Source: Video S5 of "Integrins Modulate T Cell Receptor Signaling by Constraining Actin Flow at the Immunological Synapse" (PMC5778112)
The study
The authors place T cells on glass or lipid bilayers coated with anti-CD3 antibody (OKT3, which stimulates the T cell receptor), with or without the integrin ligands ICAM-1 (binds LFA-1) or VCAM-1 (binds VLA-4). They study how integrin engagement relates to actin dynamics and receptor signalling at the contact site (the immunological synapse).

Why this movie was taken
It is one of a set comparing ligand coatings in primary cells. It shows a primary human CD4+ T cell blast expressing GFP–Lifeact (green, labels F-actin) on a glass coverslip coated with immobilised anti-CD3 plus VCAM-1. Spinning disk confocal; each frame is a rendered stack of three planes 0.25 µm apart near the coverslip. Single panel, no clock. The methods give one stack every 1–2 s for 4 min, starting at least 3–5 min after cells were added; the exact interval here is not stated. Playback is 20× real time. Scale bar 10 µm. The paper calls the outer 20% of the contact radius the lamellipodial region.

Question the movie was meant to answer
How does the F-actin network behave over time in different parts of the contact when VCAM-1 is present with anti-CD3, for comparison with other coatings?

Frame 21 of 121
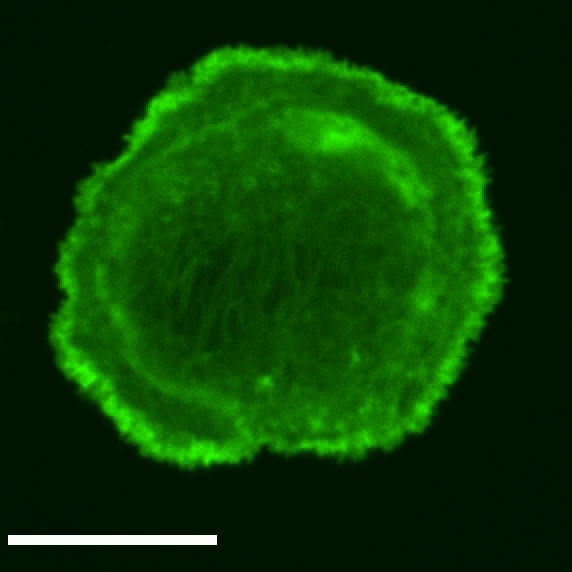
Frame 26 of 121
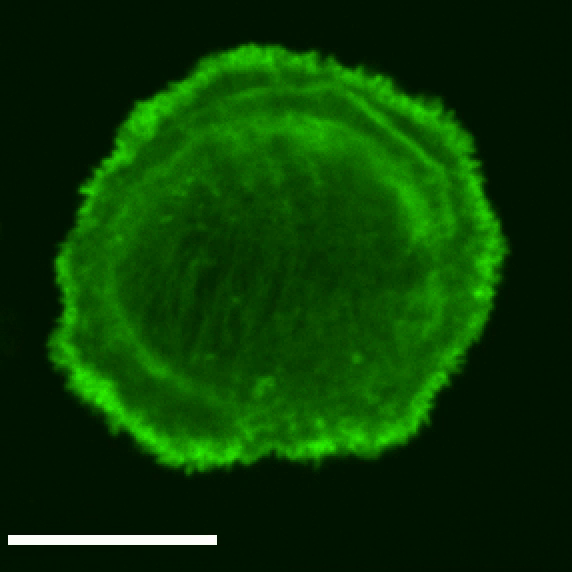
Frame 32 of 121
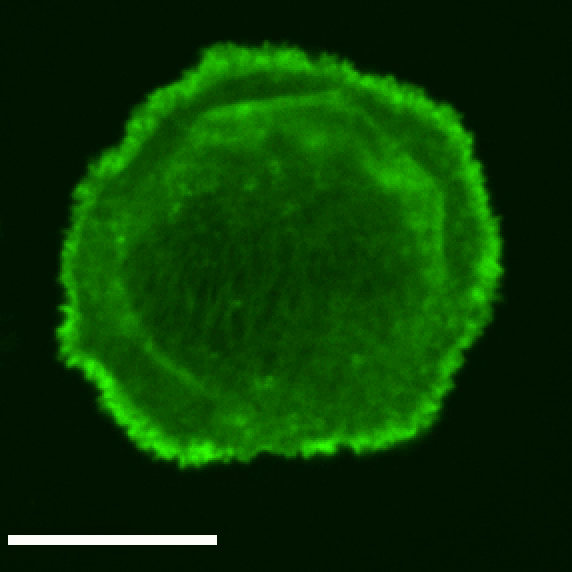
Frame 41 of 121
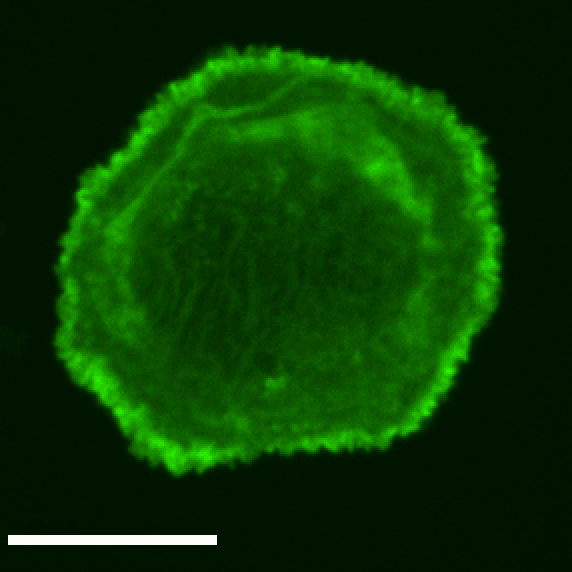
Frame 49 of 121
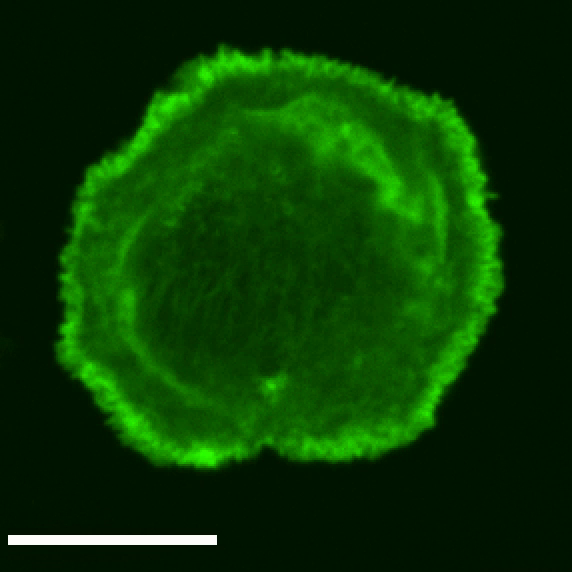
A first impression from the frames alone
A recurrent notch and a stationary F-actin focus mark the border between an arc-forming sector and a punctate, arc-poor sector. Seen: the rim notch opens at nearly the same place around frames 18-26, 35, 45-53 and 102-103, closing in between. The persistent focus lies roughly on the same radius. The lower-left arc ends close to this site (frames 18-26 and 49). Beyond it, the lower/lower-right sector has mostly granular F-actin and few long arcs, apart from short-lived strands around frames 86-93. Inference: the T cell may have a local anchor or signalling site there that splits the actomyosin ring into sectors with different organisation, rather than one symmetric ring. A microtubule, adhesion or WASp-rich patch could do this; none is labelled. The notes treat notch and focus separately and do not ask why arcs stop there.

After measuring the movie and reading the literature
One-sided actin ring; notch is not its border
In this one T cell the inner ring of actin bundles is nearly missing from the bottom and lower-right part of the contact, and although a dent and a fixed bright spot lie near one edge of that gap, the bundles do not stop there more often than elsewhere and nothing shows that the dent or spot causes the gap.

The first reader proposed that a recurrent rim notch and a fixed F-actin focus mark the border between an arc-forming and an arc-poor part of this synapse. The test that this needs came out against it. Only 12 of 638 arc ends lie within 8 degrees of the focus radius, the 14th percentile of all angles (43rd with a looser detector). The left arc usually stops 20-30 degrees short of it. Two weak hints remain for it: an arc ends at 85-120 degrees in 8 of 11 deep-notch frames versus 27 of 50 others, and in the ICAM-1 movie S6 the one persistent dent lies near a sector edge. A molecular cause cannot be tested, because only actin is labelled.

The parts themselves are real. The notch sits at 91-95 degrees (straight down is 90), deepens around frames 15-21, 34-36 and 47-53, and shallows between rather than fully closing. Dents at 170 and 217 degrees are as persistent. The focus lies 3 um inside the rim and scatters by 0.15 um, but other static spots exist, and its brightness is not significantly coupled to notch depth. Describing the sector as punctate is weakly supported.

The one-sided ring is the solid finding, in 1 of 1 cell on this coating. Arcs occur at 30-105 degrees in 16 of 61 sampled frames, and in 57-60 of 61 in three equal sectors elsewhere. Painted arcs of moderate brightness are found in the poor sector in 16 of 16 frames; faint ones are not. An optical cause is therefore less likely but still possible.

Inward movement was almost undetectable at 60-105 degrees in the first third and reached 0.08-0.12 um/frame in the last, when arc cover there was still 0.00-0.01. The still zone is narrower than the arc-poor zone, static features bias the reading to zero, and the outer-zone reading was inconsistent.

The best reading, inferred, is ordinary unevenness of the actomyosin ring, with notch and focus as separate static features, perhaps from the substrate. Of three other primary-cell movies, S6 has a comparable low-arc sector. Figure 5D of the paper pictures a similar actin crescent in a fixed cell, without discussing it. Figure 1F shows bimodal flow that the authors ascribe to differences between cells; my data do not overturn that. Arc variation (PMC5560663) and local slowing of actin (PMC2912367) are already known. What is left is one live, measured case of a known kind.

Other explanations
1. Local anchor or signalling patch splits the ring (first reader), about 7%. For: notch and focus share a radius within 1-4 deg, the focus is fixed, arc ends at 85-120 deg are slightly commoner in deep-notch frames (8 of 11 versus 27 of 50), and S6's dent is near a sector edge. Against: arc ends near the focus at the 14th or 43rd percentile; arcs are absent over about 65 deg on one side of it; notch and focus not significantly coupled. Decisive labels cannot be tested here.
2. Substrate defect, debris or membrane fold pins rim and actin at the lower edge, about 18%. For: notch, dim rim, flanking bright strands and focus are fixed in the lab frame. Against: explains a few micrometres, not a 75-deg sector. No substrate image.
3. Optical effect (arcs lying above the three-plane stack, or too faint, in that sector), about 20%. For: three planes only; temporal SD is lower there (6-8 grey at 30-90 deg versus 8-15 outside the sector); painted arcs of 10 grey are missed there. Against: painted arcs of 15-20 grey are found (13 and 16 of 16); rim and puncta look sharp; mean annulus brightness differs modestly (83-93 versus 86-110).
Checked: centroid scatter under 3 px and stable area, 342 to 343 um2; no duplicated frames and about 10% loss of mean intensity.

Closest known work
Nearest: PMC5778112 (source, opened), Figure 5D: same crescent-versus-sparse layout in a primary CD4+ cell on patterned VCAM-1; fixed, not measured or discussed.
PMC5560663 (opened by keyword): mouse CD8+ T cells scored as organised, disorganised or no arcs, anisotropy in 7-8 regions around each pSMAC. Same kind of arc variation, compared by ligand strength, not by fixed sectors over time.
PMC9142150 (opened by keyword): B-cell arcs with ICAM-1, versus short filaments and foci without it. Between conditions, not side by side in a cell.
PMC2912367 (opened by keyword): actin locally slowed over trapped TCR clusters, 58 versus 88 nm/s. Imposed barriers, Jurkat, no arc loss.
PMC7049817 (opened by keyword): WASP-dependent foci sustain synapse symmetry; many dynamic foci, not one fixed spot.
PMC4355629 (abstract only): WASP-dependent actin foci at TCR sites.
Left as new: only the live measurement, in one cell, that an arc-poor sector persists for the whole movie and stays arc-poor after inward movement becomes detectable there.

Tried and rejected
Focus track in a check locked onto the rim; replaced by a check. The neighbouring-angle comparison in a check overlaps the focus and other spots, so it is descriptive only. Structure-tensor flow failed its own positive control and was discarded. An early injection control was mixed (0.112 in one bin, 0.031 in a bin containing the focus). Ensemble correlation agrees in direction but is biased to zero. The any-direction arc detector gives 0.22-0.45 cover in the core of the poor sector; the tangential one has a positive control. S4 movement was not measurable at these lags. S7 and S6 arc-movement correlations were not significant.

